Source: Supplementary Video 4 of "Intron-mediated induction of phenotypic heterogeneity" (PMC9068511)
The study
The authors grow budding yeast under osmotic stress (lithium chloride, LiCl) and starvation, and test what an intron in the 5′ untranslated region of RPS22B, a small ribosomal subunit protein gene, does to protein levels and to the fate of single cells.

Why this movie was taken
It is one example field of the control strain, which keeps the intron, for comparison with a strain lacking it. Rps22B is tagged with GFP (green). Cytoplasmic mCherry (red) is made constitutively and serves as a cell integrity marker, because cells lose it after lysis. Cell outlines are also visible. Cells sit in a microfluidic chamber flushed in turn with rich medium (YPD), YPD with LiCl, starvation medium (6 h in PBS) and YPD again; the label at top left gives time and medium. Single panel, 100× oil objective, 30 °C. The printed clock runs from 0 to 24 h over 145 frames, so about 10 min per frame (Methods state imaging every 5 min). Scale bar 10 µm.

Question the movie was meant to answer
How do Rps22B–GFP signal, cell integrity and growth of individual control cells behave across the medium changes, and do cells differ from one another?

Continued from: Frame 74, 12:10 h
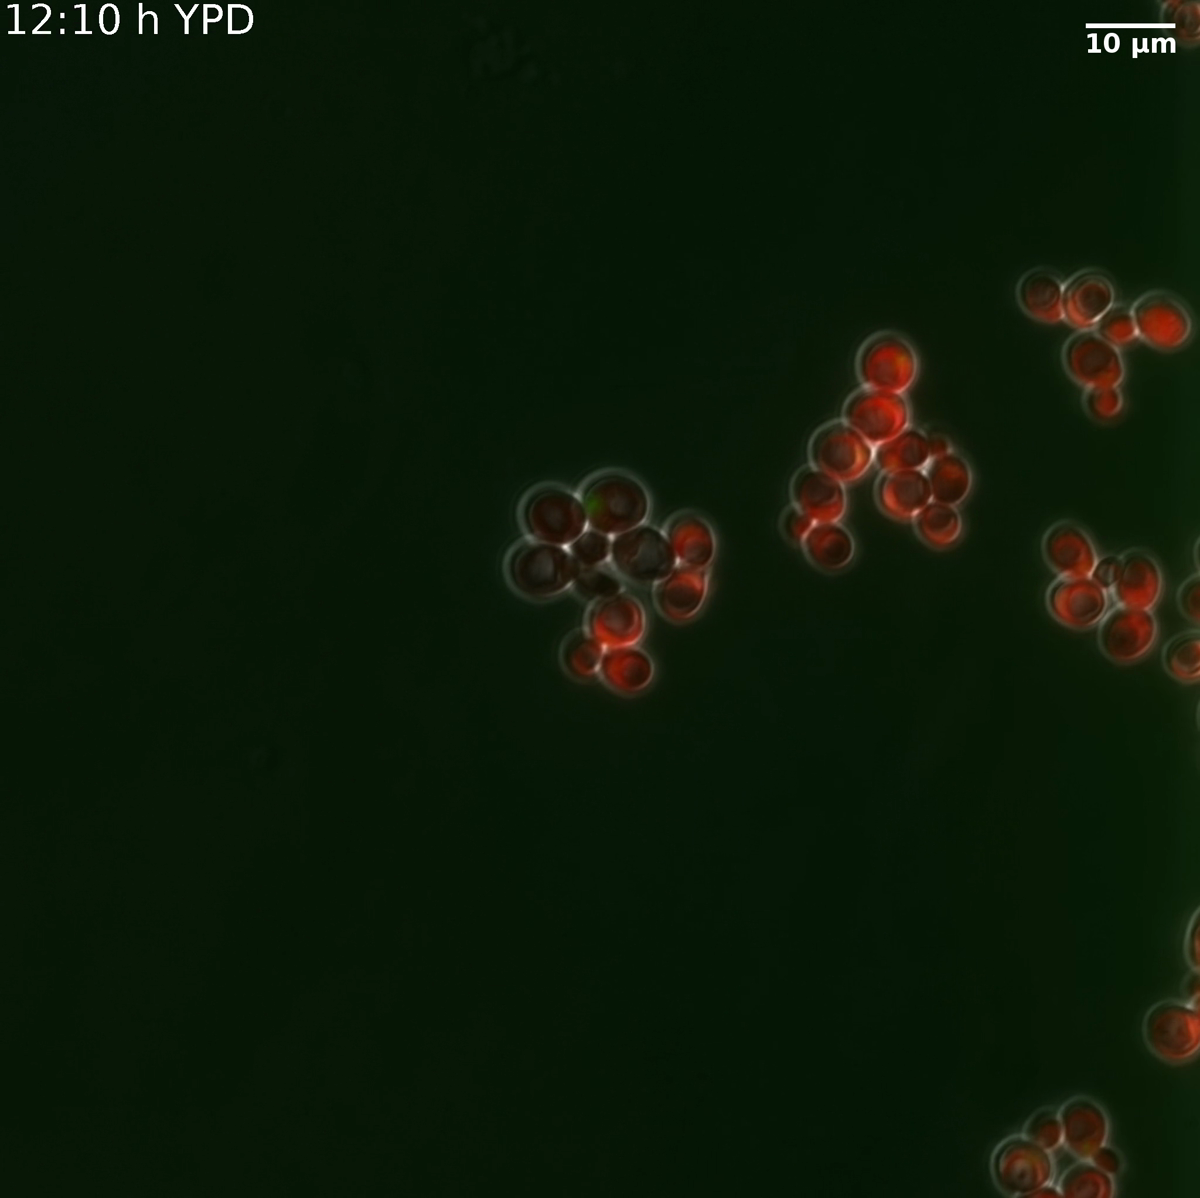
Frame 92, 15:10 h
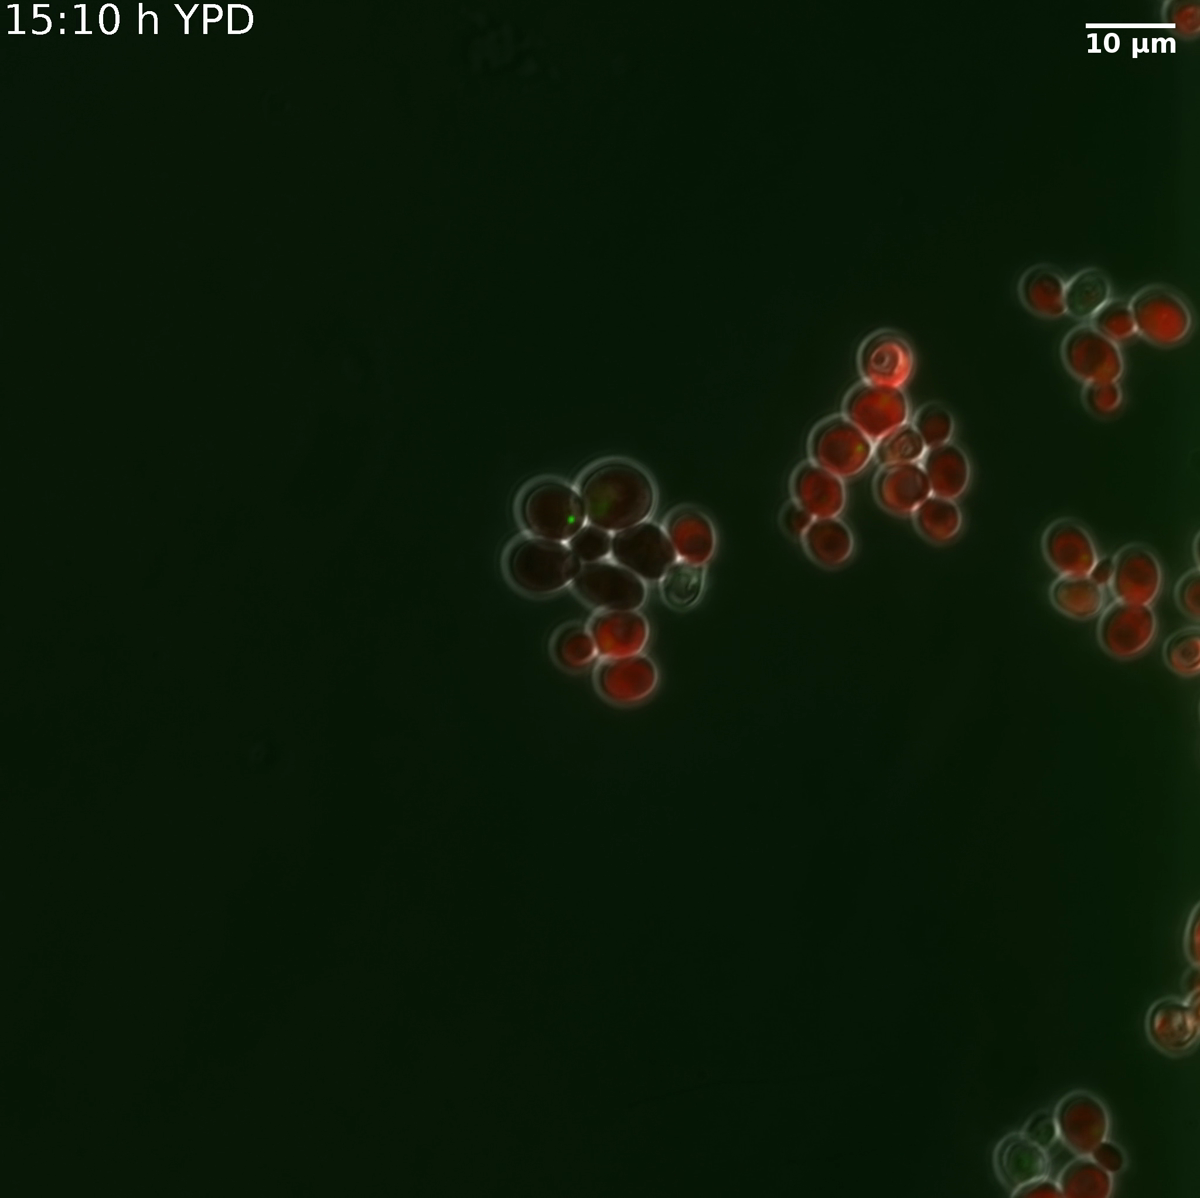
Refeeding has split the population: some yeast die, while others resume growth. Two mCherry-positive cells, one touching the mCherry-poor group and one in the upper-right group, become wrinkled and lose most mCherry by 13:10. A mother in the group right of the cluster swells inside from 12:20, flattens by 13:00 and then pales slowly. Two lower-edge cells follow, probably including the one that kept diffuse GFP. Their membranes probably ruptured; the walls remain as ghosts, whose residual green need not be Rps22B. Two main-cluster cells develop abnormal interiors: the top one stays mCherry-bright, while one on the right arm fades partly by 14:40. Starvation damage or glucose-triggered PKA signalling before defences recover could explain death on feeding, but neither is shown.

Rps22B–GFP spots rebound about two- to three-fold in several intact cells within an hour, then fade again in some. Rising pH, re-formed nucleoli or new synthesis could each do this; it does not predict growth, since these left-arm cells barely enlarge.

The mCherry-poor cells enlarge, and one small bud beneath them becomes nearly full-sized by 14:10. The arrested bud on the main cluster's right arm also grows clearly by 15:10, so arrest was reversible with or without mCherry. A compact spot appears in one mCherry-poor cell by 15:10. Vacuole-like areas become less distinct, consistent with leaving starvation.

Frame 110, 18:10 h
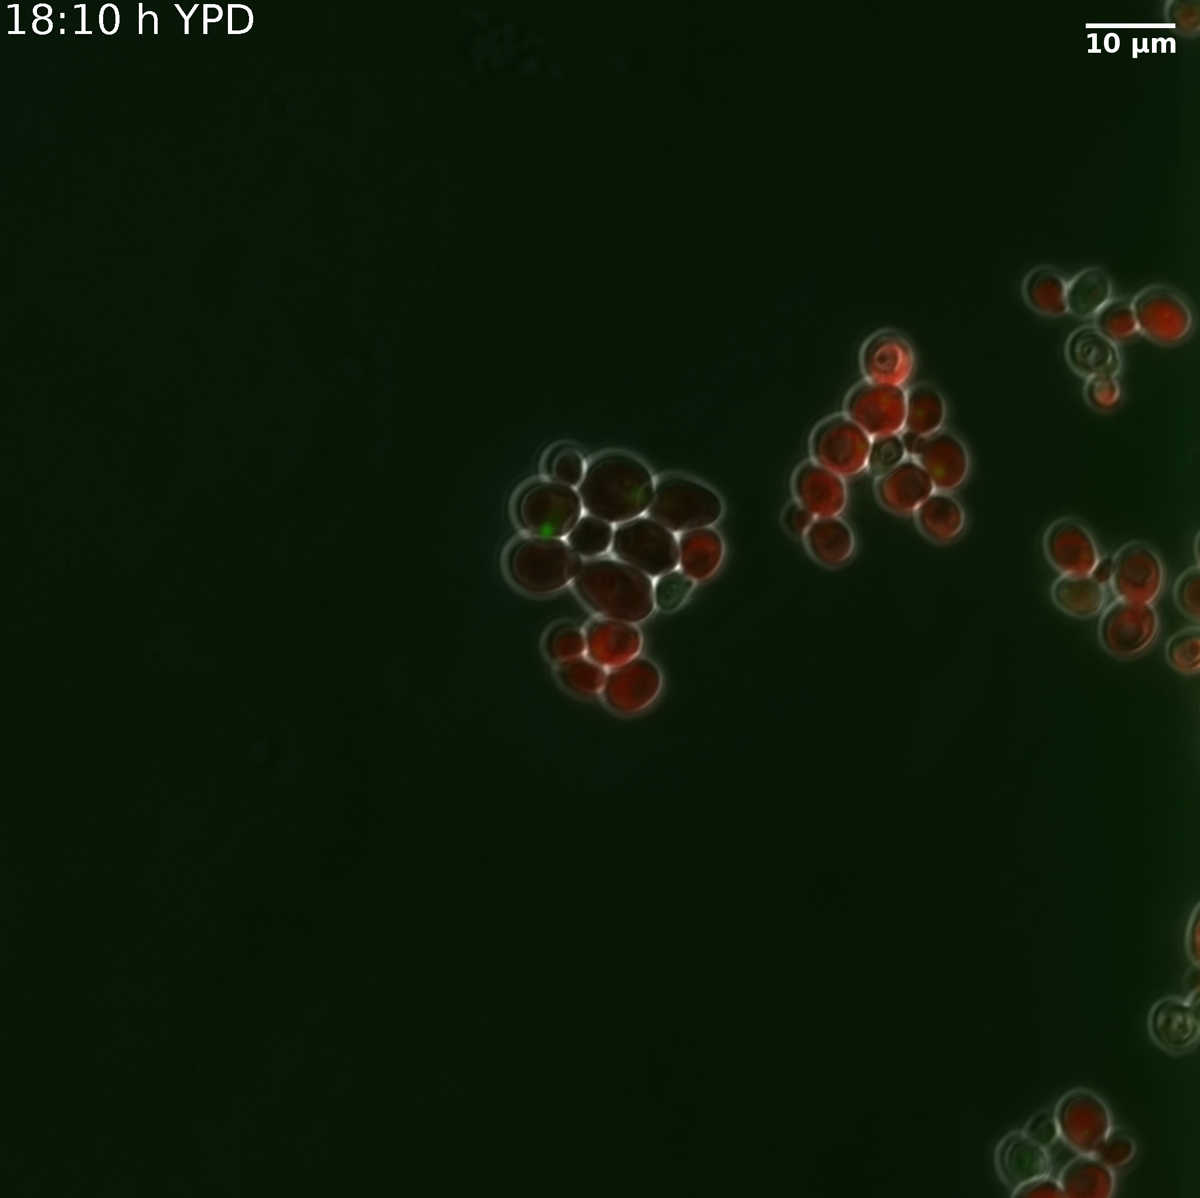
The population is still diverging: more yeast resume division while others die up to five hours after refeeding. The mCherry-poor cells start new buds near 16:40 and 16:50, and the first becomes nearly full-sized by 18:10, showing restored biosynthesis. Some mCherry-positive cells also restart: a right-arm mother in the main cluster buds at about 16:30 and again by 18:10, roughly 100 min apart, and the trio beneath the mCherry-poor cells gains a fourth cell from about 17:20, probably a daughter.

Death is staggered. The damaged right-arm cell loses its remaining mCherry, and an upper-right mother that looked intact at 15:10 collapses abruptly at about 17:10 and is a ghost by 17:40. Her attached bud keeps mCherry but looks pale and abnormal. Delayed failure suggests lasting damage or a failed restart, but its cause is not visible.

Rps22B–GFP persists in one mCherry-poor cell, where the spot brightens around 16:10–17:10, supporting renewed expression. On the right arm, compact spots return in the budding mother and her daughter only at about 18:00, after budding had already resumed, and other growing cells show weak or patchy signal. A bright spot is therefore not required before regrowth.

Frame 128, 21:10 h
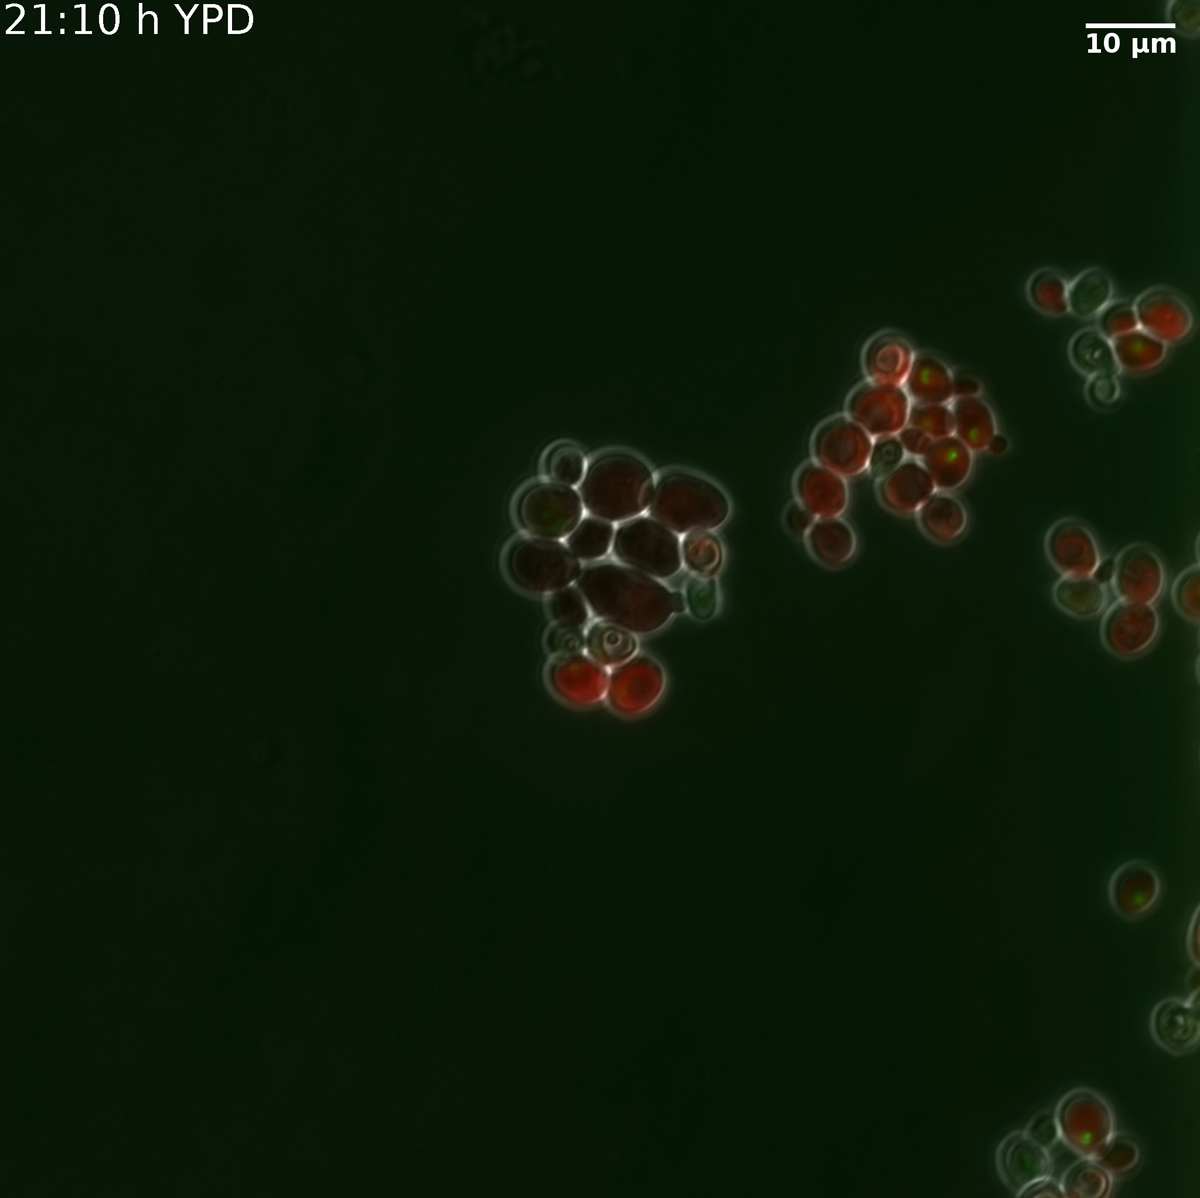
The yeast in one lineage have now returned to fast division, while their neighbours stay arrested or die. On the main cluster's right arm, a new bud appears by 19:10 and carries its own Rps22B–GFP spot by 20:30; more small buds follow by 21:10. Compact spots are clear in several of these dividing cells, whereas intact left-arm cells neither grow nor keep clear spots. Renewed Rps22B synthesis and nucleolar ribosome assembly probably accompany restart there.

The match is not universal. An intact lower-edge cell brightens its spot about five-fold between 19:10 and 21:10 without enlarging, and its attached bud stays small, so Rps22B can accumulate without growth. Conversely, an mCherry-poor cell loses its compact spot after 19:40 without lysing, though focus could contribute.

Death continues about eight hours after refeeding. The mCherry-positive cell touching the mCherry-poor group wrinkles by 19:10, two cells beneath that group collapse from about 19:20, another lower-edge cell collapses by 20:30, and the ghost mother's bud loses its mCherry. Some mCherry fades gradually after wrinkling, suggesting slow leakage or breakdown. Two full-sized spotted cells appear abruptly elsewhere, probably carried in by flow.

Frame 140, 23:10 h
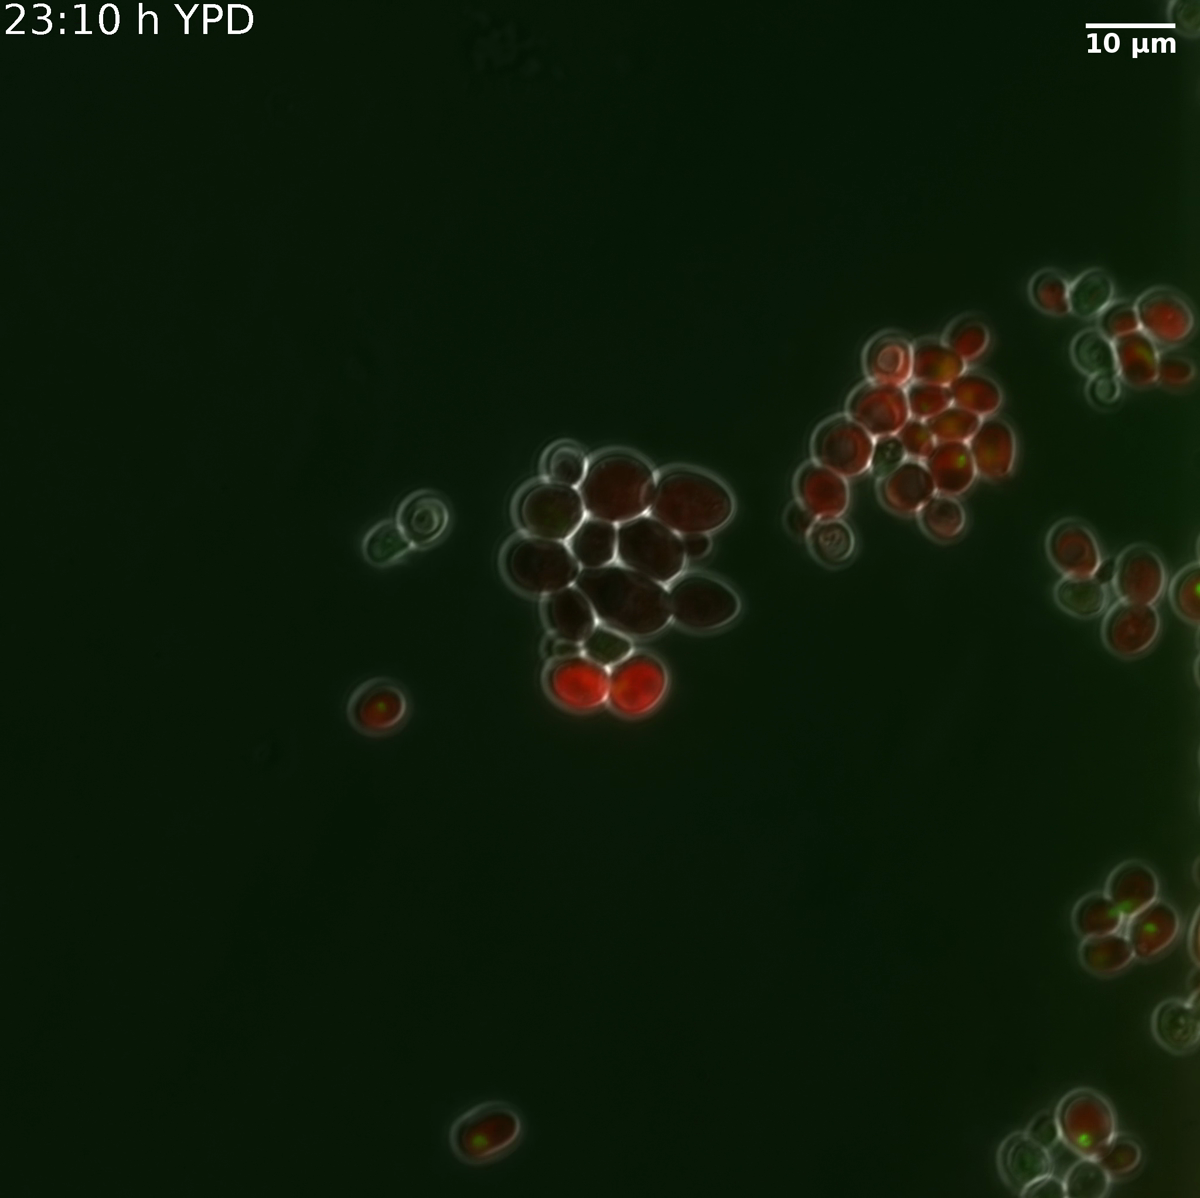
The recovered yeast are back to repeated, near-baseline division, while arrested neighbours still die ten hours after refeeding. On the main cluster's right arm, one bud becomes a daughter with an Rps22B–GFP spot by 22:10. It leaves, and another bud marks its place at 22:30, roughly 80–90 min after the first, close to the 70 min unstressed cycle. A second spotted daughter leaves between 22:50 and 23:10. Survivors therefore again make and pass on Rps22B, although spot brightness varies.

An mCherry-poor cell grows a tiny bud to near full size in about 80 min without a persistent spot, so bright Rps22B–GFP is not needed for rapid growth; RPS22A may supply enough protein. Nor is it sufficient: the intact lower-edge cell now has one of the brightest spots in the field but has not grown or budded anew. The growing bud probably helps dislodge two ghosts.

The lowest left-arm cell wrinkles and pales by 22:30, so intact arrest there was not lasting safety. The bright mCherry pair remains intact but unbudded. The isolated spotted cell is joined by a second full-sized one by 21:50, probably carried in by flow; each then buds, making four. The arrival in the upper-right group also cycles, budding near 21:30 and again by 22:50.

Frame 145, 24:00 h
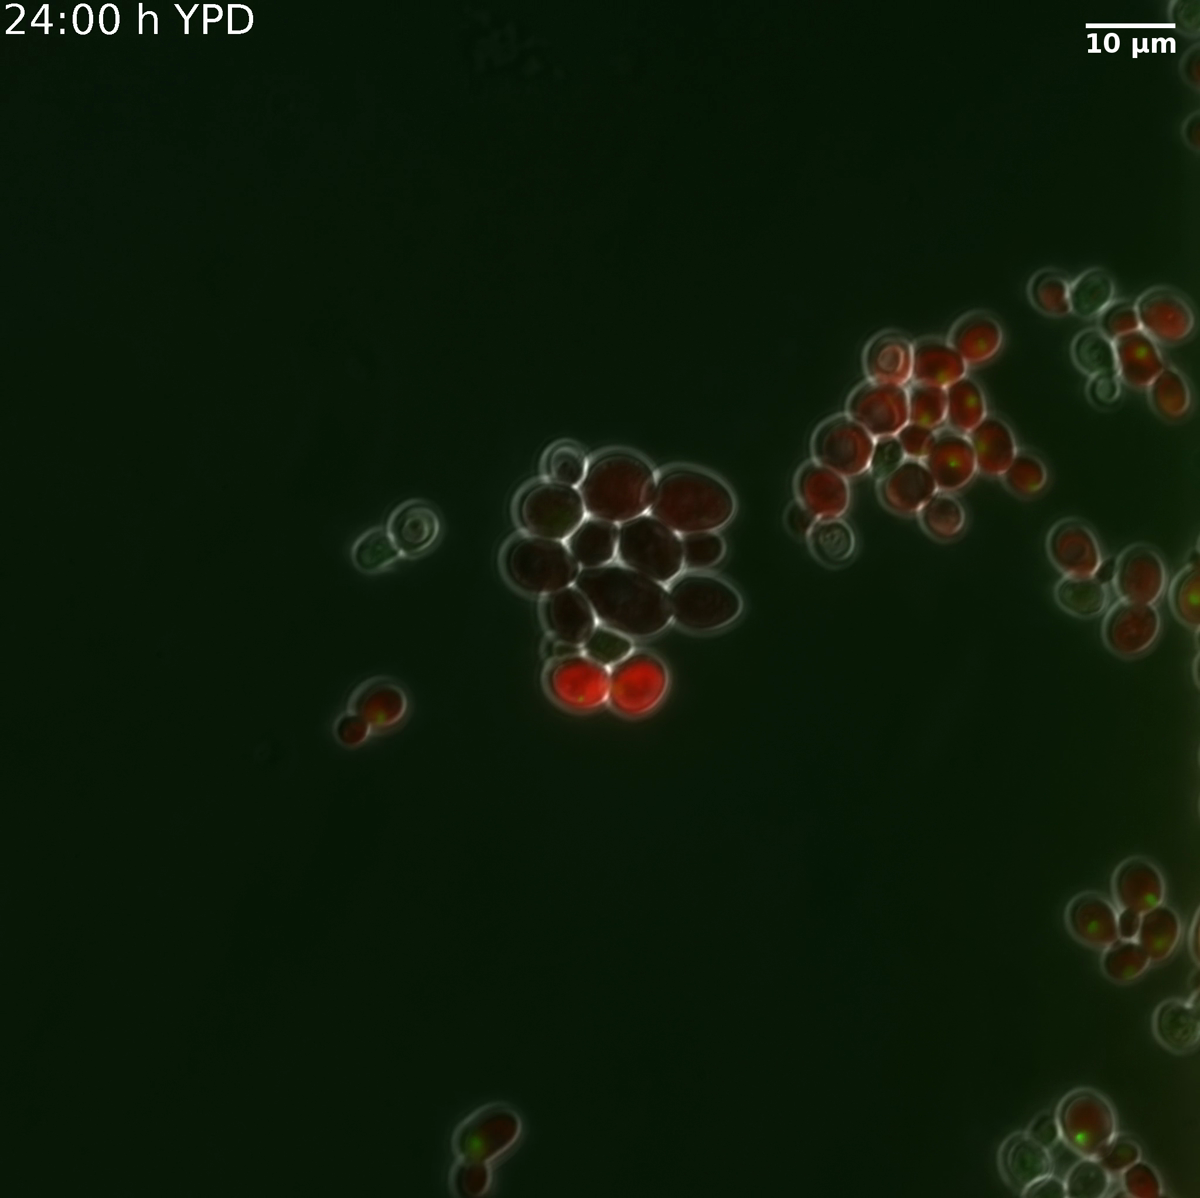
The experiment ends with opposite fates side by side in the same YPD: some yeast are cycling fast, others stay intact but do not grow, and ghosts lie between them. On the main cluster's right arm, a bump seen by 23:20 becomes a daughter with an Rps22B–GFP spot by 24:00, and the bud at the arm's top also shows a spot from about 23:50. These cells again supply both biomass and Rps22B to daughters. A neighbouring spotted cell disappears after 23:40 without losing mCherry, probably washed away. Both isolated cells bud by 23:40, and a bud enlarges in the lower-right foursome, but these lineages were probably founded by cells that arrived by flow and may not have the same history.

The bud between the mCherry-poor cells also expands without a clear spot.

The bright mCherry pair and remaining left-arm cells stay unbudded, and no new lysis is clear. The pair's strong mCherry and the persistently bright Rps22B–GFP spot in the arrested lower-edge cell suggest that some non-growing cells are alive and still hold or make protein; others may be failing slowly. Differences in damage, age, cycle stage or ribosome content could explain this split, but this field alone cannot separate them.

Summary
Budding yeast need new ribosomes to grow, and Rps22B supplies part of one small-subunit protein, alongside its paralog Rps22A. In YPD (0–3 h), cells budded roughly every 70 min. Mothers passed each daughter a share of a compact Rps22B–GFP spot, probably nucleolar, late in budding. In LiCl (3–6 h), budding continued more slowly in places, and spot signal per cell area fell by about 60% between 03:30 and 06:00 while mCherry held steady. In PBS (6–12 h), budding stopped even in cells already carrying buds, and spots faded steadily until most were barely visible. Lower synthesis, loss or dispersal of protein, or acid quenching of GFP could each contribute. Cells kept mCherry, and vacuole-like areas became clearer.

Refeeding, rather than starvation, brought visible lysis, with mCherry largely lost in the first cells by 13:10 and deaths continuing past 22 h. Spots rebounded within an hour in several intact cells, often without growth. mCherry-poor cells resumed growth by 14:10, and a right-arm lineage enlarged its arrested bud by 15:10 and budded from about 16:30. It was near baseline pace by 22:30, with spots in mothers and daughters. By 24:00 cells were cycling, intact but not growing, or ghosts.

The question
The movie answers this partly. Cells clearly differ: after the same refeeding, neighbours lyse, stay arrested or divide (compare 09:10, 15:10 and 24:00). Integrity is clear for mCherry-positive cells, and growth is clear where lineages stay in place. Rps22B–GFP is bright in YPD, falls through LiCl (03:40 to 06:00) and PBS, and returns in many dividing cells (24:00). The link to growth is loose: mCherry-poor cells grow without clear spots, while an arrested lower-edge cell becomes very bright after 20:00 without growing. Focus, medium glow and possible pH effects limit the GFP reading, and flow removes and adds cells. In the companion field of the intron-deletion strain, spot signal per area fell only about 12% over 03:30–05:30, against about half here, which fits intron-dependent repression in LiCl; one field each cannot establish it. That field also lysed after refeeding.

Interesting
1. Cells rupture after refeeding, not during PBS, and do so over about ten hours. Feeding may expose or trigger damage. The timing is clear, the cause unknown. Compare continued PBS with refeeding by glucose, amino acids or osmotically supported medium, using propidium iodide to date permeability loss.

2. mCherry-poor cells were alive from the start and restarted early, though one of their later buds stalls and looks pale. They may have lost or silenced the marker, be a different strain, or escape a cost of expressing it. Survival is clear, but one lineage cannot show an advantage. Recover and genotype such cells, then compare many lineages with and without mCherry.

3. Rps22B–GFP concentrates in an inherited spot, although mature ribosomes should fill the cytoplasm. It may mark newly imported protein, or tagged protein that is poorly assembled or exported, which could also explain a bright spot in a cell that does not grow. A nucleolar location is likely but unproven. Test with a nucleolar marker, polysome fractionation and pulse-labelled Rps22B, and tag Rps22A to check whether it supports the spotless growing cells.

